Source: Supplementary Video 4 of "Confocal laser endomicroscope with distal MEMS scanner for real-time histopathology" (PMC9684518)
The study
The authors build a thin fibre-coupled confocal endomicroscope with a tiny scanning mirror in its tip, pass it through the working channel of a standard colonoscope, and image the colon lining of patients during routine colonoscopy.

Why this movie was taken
It is the ulcerative colitis example in a set that covers normal mucosa and several colon diseases. The site is the cecum of a living patient. Contrast comes from fluorescein (488 nm excitation, shown in greyscale, brighter means more fluorescence), a general dye, not a marker of one cell type; it was injected intravenously or sprayed on, and which was used here is not stated. Single panel, horizontal optical section with the tip touching the mucosa (working distance 0 µm). Captured at 20 frames per second; no clock is printed, and playback speed and real duration are not stated. Scale bar 50 µm; field up to about 250 × 250 µm. Images were post-processed (phase correction, median filter, brightness and contrast adjustment). The probe, breathing and gut movement can shift the view.

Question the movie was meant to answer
What tissue architecture, cells and dye distribution can be seen in vivo in colon mucosa with ulcerative colitis?

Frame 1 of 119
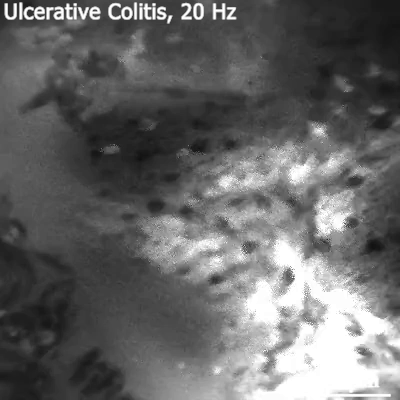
The lining of the cecum is a single sheet of absorptive and mucus-secreting goblet cells, folded into crypts and resting on a lamina propria of capillaries, connective tissue and immune cells. Tight junctions normally keep luminal contents out and plasma in. In the same study's normal sigmoid colon, a horizontal section shows dye-poor, rounded crypt profiles about 90–140 µm across, each with a small bright lumen, set in bright, mottled lamina propria. In ulcerative colitis, crypts are known to become irregular, dilated, fused or destroyed (PMC3303710), and vessels and epithelium leaky. Fluorescein marks no cell type, so this movie tests how architecture and dye access look in living, diseased mucosa.

Here the mucosa shows no regular crypt array. Dye fills a broad, ragged, partly saturated and mottled patch, surrounded by dimmer tissue. This is probably lamina propria or damaged mucosa, but normal lamina propria is bright too, so brightness alone does not show leakage; uneven probe contact also alters it. Scattered through and around the patch are dark bodies roughly 10 µm across that exclude dye. They may be leukocytes, other stromal cells or goblet cells with unstained mucin; similar bodies occur in normal lamina propria, and fluorescein endomicroscopy cannot reliably separate cell types (PMC3975275). The smooth grey band beside the patch is probably fluid or mucus, with dark clumps at its far edge that could be shed cells or debris.

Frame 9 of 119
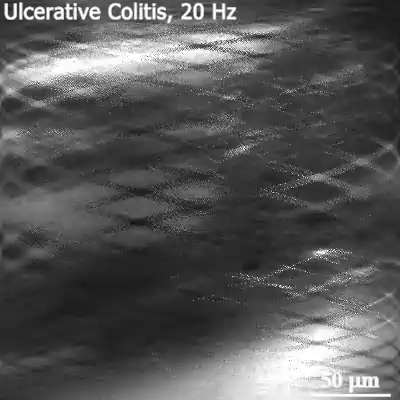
The mucosa is probably sliding past the probe tip, through gut-wall movement, breathing or a shift of the probe, rather than remodelling. Within about 0.3 s at the capture rate, the dye-rich patch with its dark bodies smears out and is replaced by darker tissue, with a separate bright band opposite. Leukocytes crawl micrometres per minute and epithelium cannot clear dye this fast, so the loss of signal says nothing about leakage stopping or cells leaving.

The diamond-shaped mesh is not a set of cell borders: it fits tissue moving while the crossing scan lines of one image are still being collected. No crypts or cells can be read reliably here.

Dye stays bright in one corner throughout but loses its cellular texture and becomes a smooth glow. That is probably dye-laden fluid or mucus, or tissue out of focus, so it neither strengthens nor weakens the case for a leaky lamina propria.

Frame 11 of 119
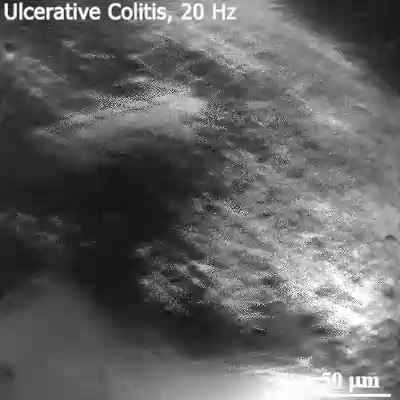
The mucosa is probably slowing against the probe, so a new stretch of tissue can be recognised from one frame to the next: the same dark hollow and dye-rich flank appear in frame 10 and sharpen here. Within about 0.1 s at the capture rate, this is a change of place, not dye seeping into tissue.

The flank is a broad, mottled mass of dye-filled tissue about 100 µm wide, with a curved outer margin, and still no row of round crypt openings. Its mottling resembles the lamina propria of the same study's normal colon. The fine dark flecks could be cells excluding dye, but residual motion also roughens the texture, so I would not count cells.

The hollow, roughly 70 by 110 µm, need not be empty. Healthy crypt epithelium also excludes dye in this study and forms dark profiles about 90–140 µm across, so the hollow could be epithelium of a crypt or of the surface. A furrow, an erosion or mucosa not touching the tip would also look dark, and no rounded crypt outline with a central lumen is visible. The smooth glow beside it still resembles fluid or mucus.

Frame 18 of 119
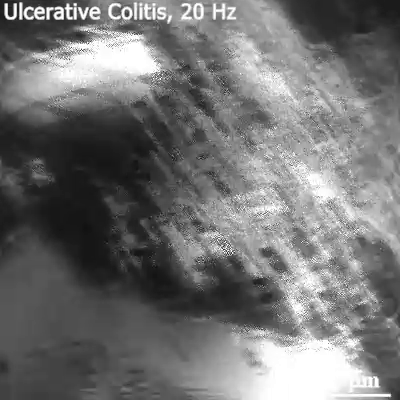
The mucosa stays nearly still against the tip for a moment, moving only about 2–5 µm per image, then slides away again, and the pause shows that the mottled flank is cellular. Dark, rounded bodies roughly 8–12 µm across, the size of cells, sit in a bright, dye-filled meshwork. They keep their relative positions as the tissue begins to drift, so they belong to it. Their irregular spacing, without the ring around a lumen that goblet cells form in a cross-cut crypt, favours cells of the lamina propria. Similar bodies sit in the same study's normal lamina propria, so they do not by themselves show leukocyte infiltration.

A smooth, dye-rich bar about 105 by 35 µm lies along the hollow's edge and travels with flank and hollow. It could be dye in a widened crypt lumen or furrow, with the hollow as bordering epithelium that excludes dye, or dye-laden mucus lying on the surface. Dark specks in the smooth glow shift along with the mucosa, which suggests adherent mucus carrying debris rather than freely flowing fluid.

By frame 18 the drift has sped up to about 13 µm per image and streaks the cells. The bar and the mucus brighten together, probably as focus or contact changes; this is too abrupt to read as a new vascular leak.

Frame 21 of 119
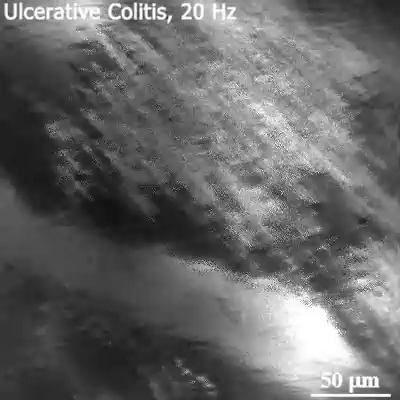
The mucosa keeps sliding under the tip, carrying the hollow, mottled flank and mucus together by roughly 50 µm in about 0.1 s at the capture rate. This is passive transport: cell bodies streak along the direction of travel, and no cell migrates on its own.

The drift brings more of a second dark, fairly smooth space into view on the flank's far side, so the flank is a cellular partition between two spaces. It could be lamina propria separating distorted crypts, whose epithelium would look dark, or a ridge between furrows; without a clear epithelial lining, neither is settled. Where the partition narrows, dye-excluding bodies about 10 µm across cluster within thin bright outlines, which fits dye between packed cells but does not separate leukocytes from goblet cells.

The saturated patch in the mucus shifts only about half as far as the tissue and shrinks, so its brightness is not carried by one fixed pool of dye. Contact, focus or uneven illumination probably decide where along the mucus saturation appears.

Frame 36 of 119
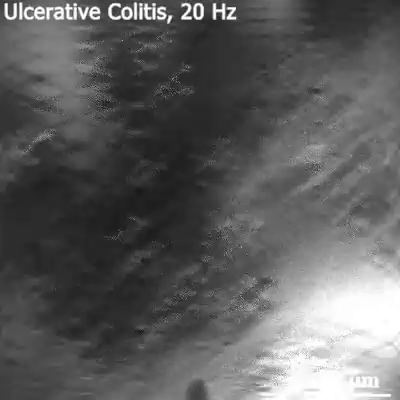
The mucosa slides past the tip by roughly 250 µm, about one field width, carrying the hollow and most of the mottled flank out of view and changing drift direction from about frame 33. This is still passive transport, over about 0.65 s at the capture rate.

The smooth, mucus-like band travels with the tissue, and behind it opens another dark space holding bright specks and strands that move along with it. These could be dye-stained mucus threads or shed-cell debris in a furrow, or dye between the cells of a dye-poor epithelium. Dye-filled tissue borders the space, with dark bodies about 10–20 µm across clearest around frame 33; leukocytes and goblet cells both remain possible, and no regular crypt openings appear.

The earlier saturated patch dims as it leaves its corner, while newly arriving material saturates there, so contact or optical conditions probably contribute to the glare. The small dark knob at the field's edge stays put while tissue moves, so it is probably not a cell.

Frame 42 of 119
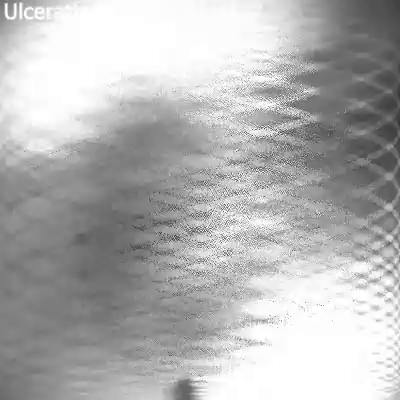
The mucosa drifts quickly and gathers speed, from roughly 30 to 40 µm per image, then lurches under the tip, and a different dye-rich surface is probably swept into view. Until about frame 39 the dark space persists, crossed by a thin, speckled strand that runs parallel to its dye-filled border; this could be a mucus thread or the space's opposite margin, drawn out by motion. From frame 40 a bright region enters beyond that strand, and within two frames, about 0.1 s at the capture rate, it saturates while the former dark space brightens to grey.

Capillary leakage or diffusion through tissue would not raise dye across some 200 µm that fast. Dye-laden mucus or exudate, tissue pressed closer to the tip, or stray out-of-focus light are likelier. The opposite bright patch fades through frame 41, then saturates again, which strengthens the case that contact or optics shape these glows. The crossing diamonds are motion distortion again, so neither cell type nor crypt shape can be judged here.

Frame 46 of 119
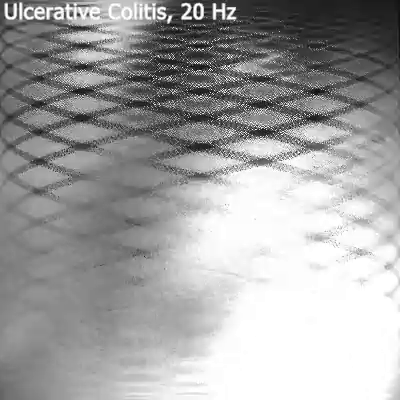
The mucosa is still moving under the tip, and the surface facing it changes faster than one image can be collected. Dye-rich material opposite the first bright patch spreads toward the middle by frame 45 while that first patch fades. By frame 46 a darker region has appeared on the first patch's side. Its dark mesh reverses the bright mesh of frame 43, as expected if scan lines collected at different moments within one image met darker or brighter material. The change is therefore probably complete within about 50 ms at the capture rate, far too fast for vascular leakage, dye diffusion or cell movement.

The saturated area remains smooth, without the dye-excluding bodies of the mottled flank. Dye-laden mucus or exudate, or out-of-focus tissue, would look like this. The dark region could be a furrow, less stained mucosa or tissue losing contact. The lack of visible crypts or cells here is a motion and focus limit, not evidence of crypt loss.

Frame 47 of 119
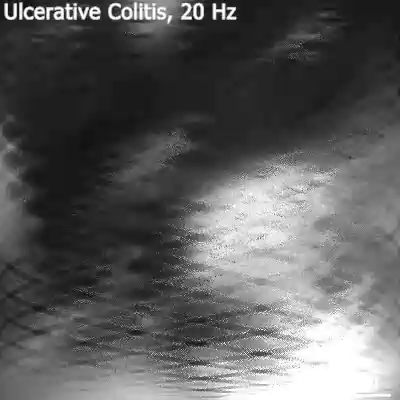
The mucosa is still moving under the tip, and the darker space that began to enter at frame 46 now fills more than half the field, leaving dye-rich material as a smaller island and one saturated corner. The motion mesh has moved toward that corner, so the replacement was still under way while this image was collected. About 50 ms at the capture rate is far too short for dye to wash out or be cleared, so the tissue has either slid away or lost contact.

The space is mostly smooth and holds only faint, wispy patches. Dye-poor epithelium, a furrow with mucus threads, or tissue out of focus would all look like this.

As the glare recedes, darker bodies roughly 10–20 µm across appear along the island's far flank. They could be dye-excluding cells, probably leukocytes or goblet cells, but motion still blurs them. The rounded scallops on the dye-filled margin opposite are evenly spaced at about 18 µm, as scan distortion would make them, so they are not a row of cells. No crypt lining can be traced.

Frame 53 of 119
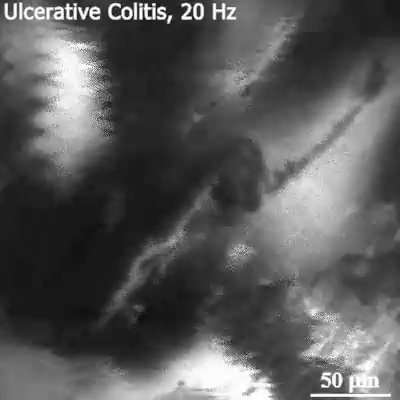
The mucosa steadies after the lurch, then drifts as one sheet, by roughly 30–40 µm over about 0.15 s at the capture rate (frames 49–53). The branching bright strand, a small bright fleck and the dye-rich patch across the dark space all shift together. Such strands probably are dye-stained mucus threads or the edges of a fold; no dark cells stream along them, so nothing identifies them as capillaries.

The dark oval body, about 30 by 45 µm, and the inner part of its narrow dark band barely move while this tissue passes. More of the band shows as dye-filled tissue slides behind it. They are therefore probably mucus or debris stuck to the tip, not a crypt opening or vessel.

The regular teeth along the dye-rich patch lengthen with motion, as scan distortion does. Clumped, mottled tissue reappears beside the dye-filled area, but no crypt array does.

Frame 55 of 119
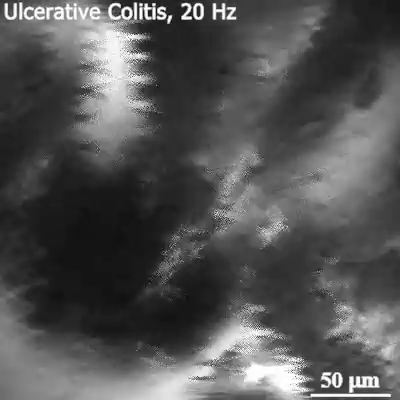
The mucosa keeps sliding under the tip as one sheet and quickens slightly: the bright fleck moves roughly 10 µm between frames 53 and 54, then about 12 µm by frame 55. The branching strand and the dye-rich patch across the dark space move broadly with it, so this is still passive transport. The strand breaks into speckled streaks, which motion during scanning explains better than a change in a mucus thread or fold edge over 0.1 s.

The dark oval and the inner part of its band lose their outlines in place instead of travelling with the tissue, and the strand's upper end now crosses the spot. That further argues against a crypt opening or vessel. The image does not tell whether material has left the tip or is merely hidden by motion and a less even background.

The dark space now shows a smooth, curved, dye-containing margin. That fits dye-laden fluid or mucus in a furrow or widened crypt lumen beside epithelium that excludes dye. No individual lining cells are resolved, so neither is established. Dimming beside the former band probably reflects moving tissue or changing contact.

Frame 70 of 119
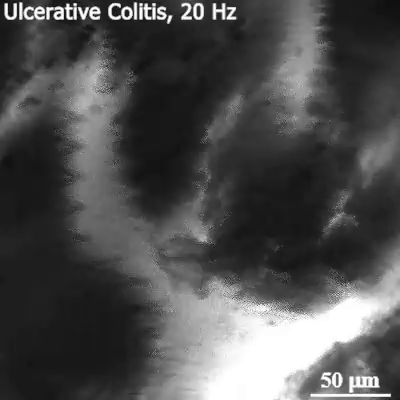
The mucosa slows sharply after an initial slide of about 50 µm, then carries its dye-rich bands and small dark bodies another 45–50 µm between frames 60 and 67 and quickens again by frame 70. This is still passive transport, but it now shows how the tissue is arranged: dye-filled bands, about 30–50 µm wide, meet in a branching pattern around dark spaces of unequal size. Normal lamina propria in this study is bright but mottled with cells, whereas these bands are smooth inside. They are therefore more probably dye-laden fluid or mucus in furrows or in widened, joined crypt lumens, with dye-poor epithelium as the dark spaces between; out-of-focus stroma remains possible.

The branching strand sharpens as motion slows, then shortens to a small fleck by frame 70 while its surroundings stay visible. It is probably tilting out of the optical section. A thin, speckled rim appears between two dark spaces, perhaps a fold edge or damaged epithelium, though no columnar cells are resolved.

A dark body about 10 µm across travels with the tissue and could be a leukocyte, goblet cell or debris. The saturated junction widens beside mottled material, but moving tissue and changing contact explain this better than fresh leakage within 0.6 s at the capture rate.

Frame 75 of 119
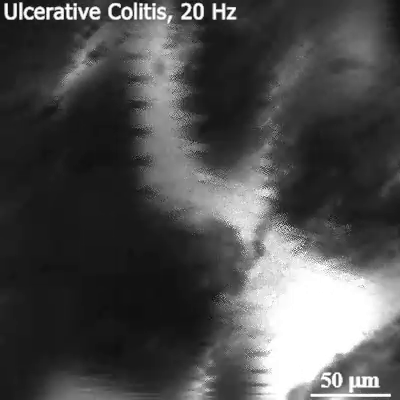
The mucosa keeps sliding. The dye-rich bands, the speckled rim and a cell-sized dark body embedded in one band travel together by about 50 µm in 0.2 s at the capture rate. A grey, dark-edged inclusion, about 40 µm across at the junction of the bands, moves only about half as far. It was first bounded on its outer side by one band; that connection fades by frame 73, leaving it open to the large dark space, while dye links the bands on its other side.

The inclusion's slower movement means that it is not fixed in the same tissue as the bands. It could be mucus or shed cells dragged along the tip, or material at another depth; its changing outline also depends on which bright background lies behind it. Shear between tissue layers is therefore not shown. The bands keep their shape and smooth interior as they move, which still fits dye-laden fluid or mucus in furrows or widened crypt lumens.

The mottled material beside the saturated junction at frame 70 keeps its edge in place while everything else moves, so it is probably on the tip or an optical effect, not tissue.

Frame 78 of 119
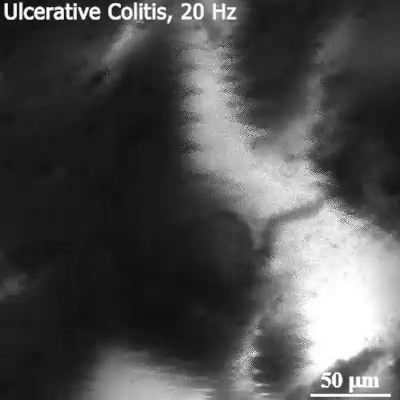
The mucosa keeps sliding, carrying the dye-rich bands, their junction and the speckled rim together by about 30 µm in roughly 0.15 s at the capture rate. The branching layout holds, so this is again passive transport, not tissue remodelling.

A narrow dark line seems to open between the junction and the saturated patch, lengthening from a short segment to about 45 µm. Its bend and lower end barely move while dye-filled material passes, and more of it appears as that bright background arrives. It is therefore probably mucus or debris on the tip, or an optical effect, as with the band at frame 53, rather than a tearing epithelium, cleft or capillary.

The inclusion's curved edge also stays almost in place, so it too probably lies on the tip. The saturated patch's near edge moves with the tissue and reveals grainy, dye-filled material without clear cell-sized bodies, which still fits mucus or exudate but does not exclude out-of-focus lamina propria.

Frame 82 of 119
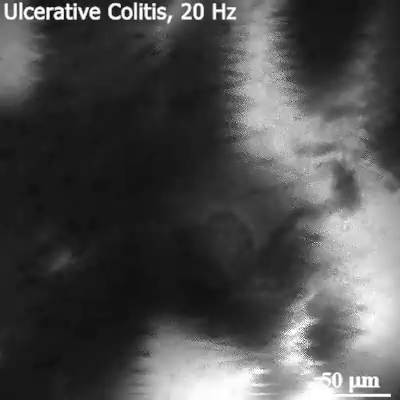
The mucosa keeps sliding passively as one sheet. The dye-rich bands, the speckled rim and the bright fleck in the large dark space all shift about 30–35 µm in roughly 0.15 s at the capture rate. Another dye-rich patch enters on the far side of that space, which now measures about 120 µm between its bright margins. A whole healthy crypt profile in this study, epithelium included, is about 90–140 µm across, so width alone does not make the space abnormal. It lacks the rounded outline and small central lumen of such a crypt, however, so a stretch of dye-poor epithelium between furrows or distorted crypts, or an out-of-contact dip, is likelier.

The narrow dark line, a second streak across the junction and a dark body about 15 by 25 µm hold their places as dye-filled material slides behind them. They are probably mucus or debris on the tip, or optical shadows, not cells or clefts. The grey inclusion's curved edge also stays put.

The saturated patch dims while the patch beyond the rim brightens, again pointing to position and contact rather than new leakage.

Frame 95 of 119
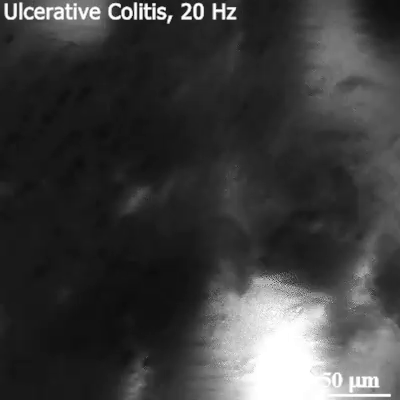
The mucosa almost stops against the tip between frames 84 and 89, then slides again, faster and faster, carrying the fleck, dye-rich bands and lower patch together by about 50 µm before frame 95. This is passive transport, but the pause shows that the large dark space is not empty. It is a dim, fairly even sheet dotted with dye-excluding bodies about 6–8 µm across, some 13–21 in each 100 by 100 µm, which drift with the bands and the fleck. Dark spots also dot the dye-poor crypt epithelium of the same study's normal colon, and goblet cells are known to appear as black holes in the surface epithelium (PMC3303710). The sheet is therefore probably epithelium with goblet cells, or with leukocytes inside it; mucus carrying shed cells is a weaker alternative.

The bands' margins become smooth and their interiors even, with only sparse dark specks in them and in a bright wedge where they narrow. Dye-laden fluid or mucus in furrows or widened crypt lumens gains support over cellular lamina propria, although no columnar cell borders are resolved along the margins.

The oval space beside the wedge travels with it, so it probably belongs to the mucosa. The smaller dark body and the inclusion's curved edge stay put, so they probably lie on the tip. The upper band dims as it moves, probably through changing contact or focus.

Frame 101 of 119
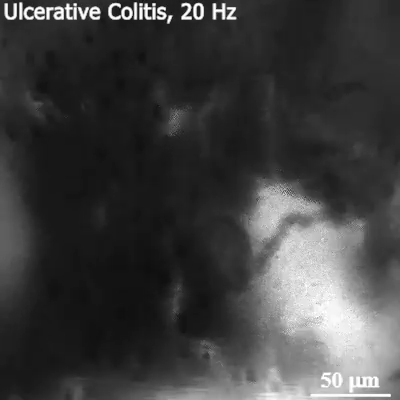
The mucosa keeps sliding passively as one sheet. The fleck, the speckled strand below it and the dye-rich patch's far corner all travel about 55 µm in 0.25 s at the capture rate, with the path bending and slowing near the end. Cell-sized dark bodies still dot the neighbouring dim sheet, as expected if it is epithelium.

This brings most of the dye-rich patch into view, and its saturated core shrinks enough to show the interior: a fine-grained mass roughly 70 by 100 µm, with no clear 8–12 µm dye-excluding bodies, crypt opening or vessels. That fits dye-laden mucus or exudate better than the cellular flank seen early on, although glare or focus could hide cells in lamina propria or an eroded surface.

The dark line that seems to split the patch emerges only as bright material arrives behind it, and its lower end stays put while the tissue passes. It is probably the frame 78 line again, on the tip or optical, not a cleft. The inclusion's curved edge also stays still and appears to cut off the patch's near side, so that outline is not a tissue boundary.

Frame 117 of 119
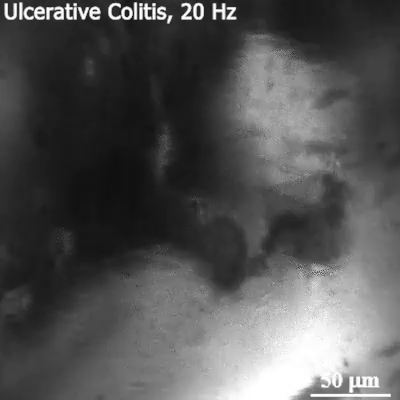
The mucosa keeps sliding passively under the tip, carrying the speckled strand, the dye-rich patch and small flecks in the large dark space about 85–90 µm in 0.65 s at the capture rate. The patch dims as it moves away while saturation stays in the same corner, so glare follows contact or optics rather than leakage. Without the glare, its interior is still fine-grained, with only a few dark specks and no clear cells or vessels, which keeps dye-laden mucus or exudate in the lead.

A much broader dye-filled band, nearly 100 µm deep and equally fine-grained, slides in behind it. Between the two, a rounded dark space about 50 µm wide travels with the tissue. It is about half the width of a healthy crypt profile in this study and shows no bright central lumen or columnar cells. An island of dye-poor epithelium, a shrunken or obliquely cut crypt, a gap in mucus and a furrow are all possible. By frame 117 its upper outline merges with the fixed dark line, so its final shape is unreliable.

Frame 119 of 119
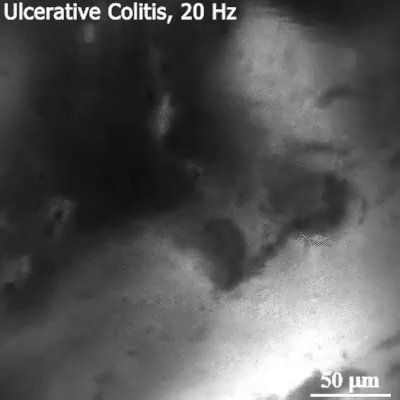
The mucosa keeps sliding passively as one sheet to the end. A small fleck, the speckled strand and the broad dye-filled band's margin all travel about 20 µm in 0.1 s at the capture rate. As dye-filled material arrives behind it, the inclusion's curved edge stays put and shows as a nearly complete dark oval, so it is probably mucus or debris on the tip, or an optical shadow, not a crypt.

The rounded dark space loses its shape: its lower margin rises with the tissue while its dark outer end stays fixed. Part of its outline at frame 117 was therefore not tissue, and a crypt is even less likely. The broad band remains fine-grained, with sparse dark specks a few micrometres across and no resolved epithelium, so dye-laden mucus or exudate still leads.

Overall, the movie shows uneven dye and no regular crypt array, compatible with colitis. The early flank is convincingly cellular, probably lamina propria, and the dim sheet around frames 84–90 is probably epithelium dotted with dye-excluding cells; leukocyte infiltration and vascular leakage remain plausible but unproven.

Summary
The cecal lining is an epithelial sheet with crypts over a vascular, immune-cell-rich lamina propria. Colitis is known to distort crypts, deplete goblet cells and loosen barriers, and fluorescein shows which spaces dye can reach. The 119 frames hold 99 different images, because every sixth frame is a repeat, so they cover about 5 s at the capture rate. The mucosa mostly slid passively under the tip, so most changes were changes of place, contact or focus. Early on (frames 1–18, to about 0.7 s), a mottled, dye-filled flank held dark bodies roughly 8–12 µm across that moved with the tissue; it resembles lamina propria. A lurch at frames 40–47 (about 1.6–1.9 s) replaced this view within a few frames, too fast for leakage or cell movement. From frame 53 (about 2.2 s), smoother dye-rich bands and strands bordered large dark spaces, one about 120 µm wide at frame 82 (about 3.4 s). A pause at frames 84–90 showed that this space was a dim sheet dotted with bodies 6–8 µm across, probably epithelium. A broad, fine-grained band, probably dye-laden mucus or exudate, dominated the end. Several dark shapes stayed fixed while tissue passed, so they probably sat on the tip or were optical.

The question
The movie answers it partly. Dye distribution is plainly uneven: bright masses and bands surround poorly stained spaces (frames 1, 53, 82, 119). Glare makes brightness unreliable, since the same corner saturates repeatedly here and in the study's Crohn's movie. The study's normal sigmoid movie shows rounded, dye-poor crypts about 90–140 µm across with small bright lumens in bright, cellular lamina propria. No such array appears here, which is compatible with colitis, but the field is small, often blurred and possibly covered by mucus, and the colon segment differs, so crypt loss is not shown. Cells are convincing in the early flank (frames 1 and 11–18) and cell-sized bodies dot the dim sheet (frames 84–90), but their types are unresolved. No columnar cell borders or capillary is identified. A lumen brighter than its epithelium is read as leakage in other colitis work (PMC3975275), but normal crypts in this study have bright lumens too. Leukocyte infiltration and vascular leakage therefore remain plausible but unproven.

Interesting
First, the early flank's dye-excluding bodies are irregularly spaced in a bright meshwork. They look like cells of the lamina propria and may be somewhat denser than in the normal movie, by less than about twofold at best and not consistently. I am fairly sure they are cells, but unsure whether they are leukocytes. A nuclear dye such as acriflavine, with a matched biopsy stained for CD45 and MUC2, would decide.

Second, the dark space at frames 84–90 carries 6–8 µm dark bodies that move with the tissue. Epithelium with goblet cells or leukocytes inside it is my leading reading, with moderate confidence; mucus carrying shed cells is the alternative. The same biopsy stains, plus a membrane label in vivo, would test this.

Third, the smooth, dye-rich bands are about 30–50 µm wide and branch, well beyond the small lumens of normal crypts. They could be furrows, or dilated and joined crypt lumens, holding dye-laden fluid or mucus. My confidence in any one is low. Imaging one site before and after washing, with known dye route and a depth series under steady contact, would show whether epithelium lines them.

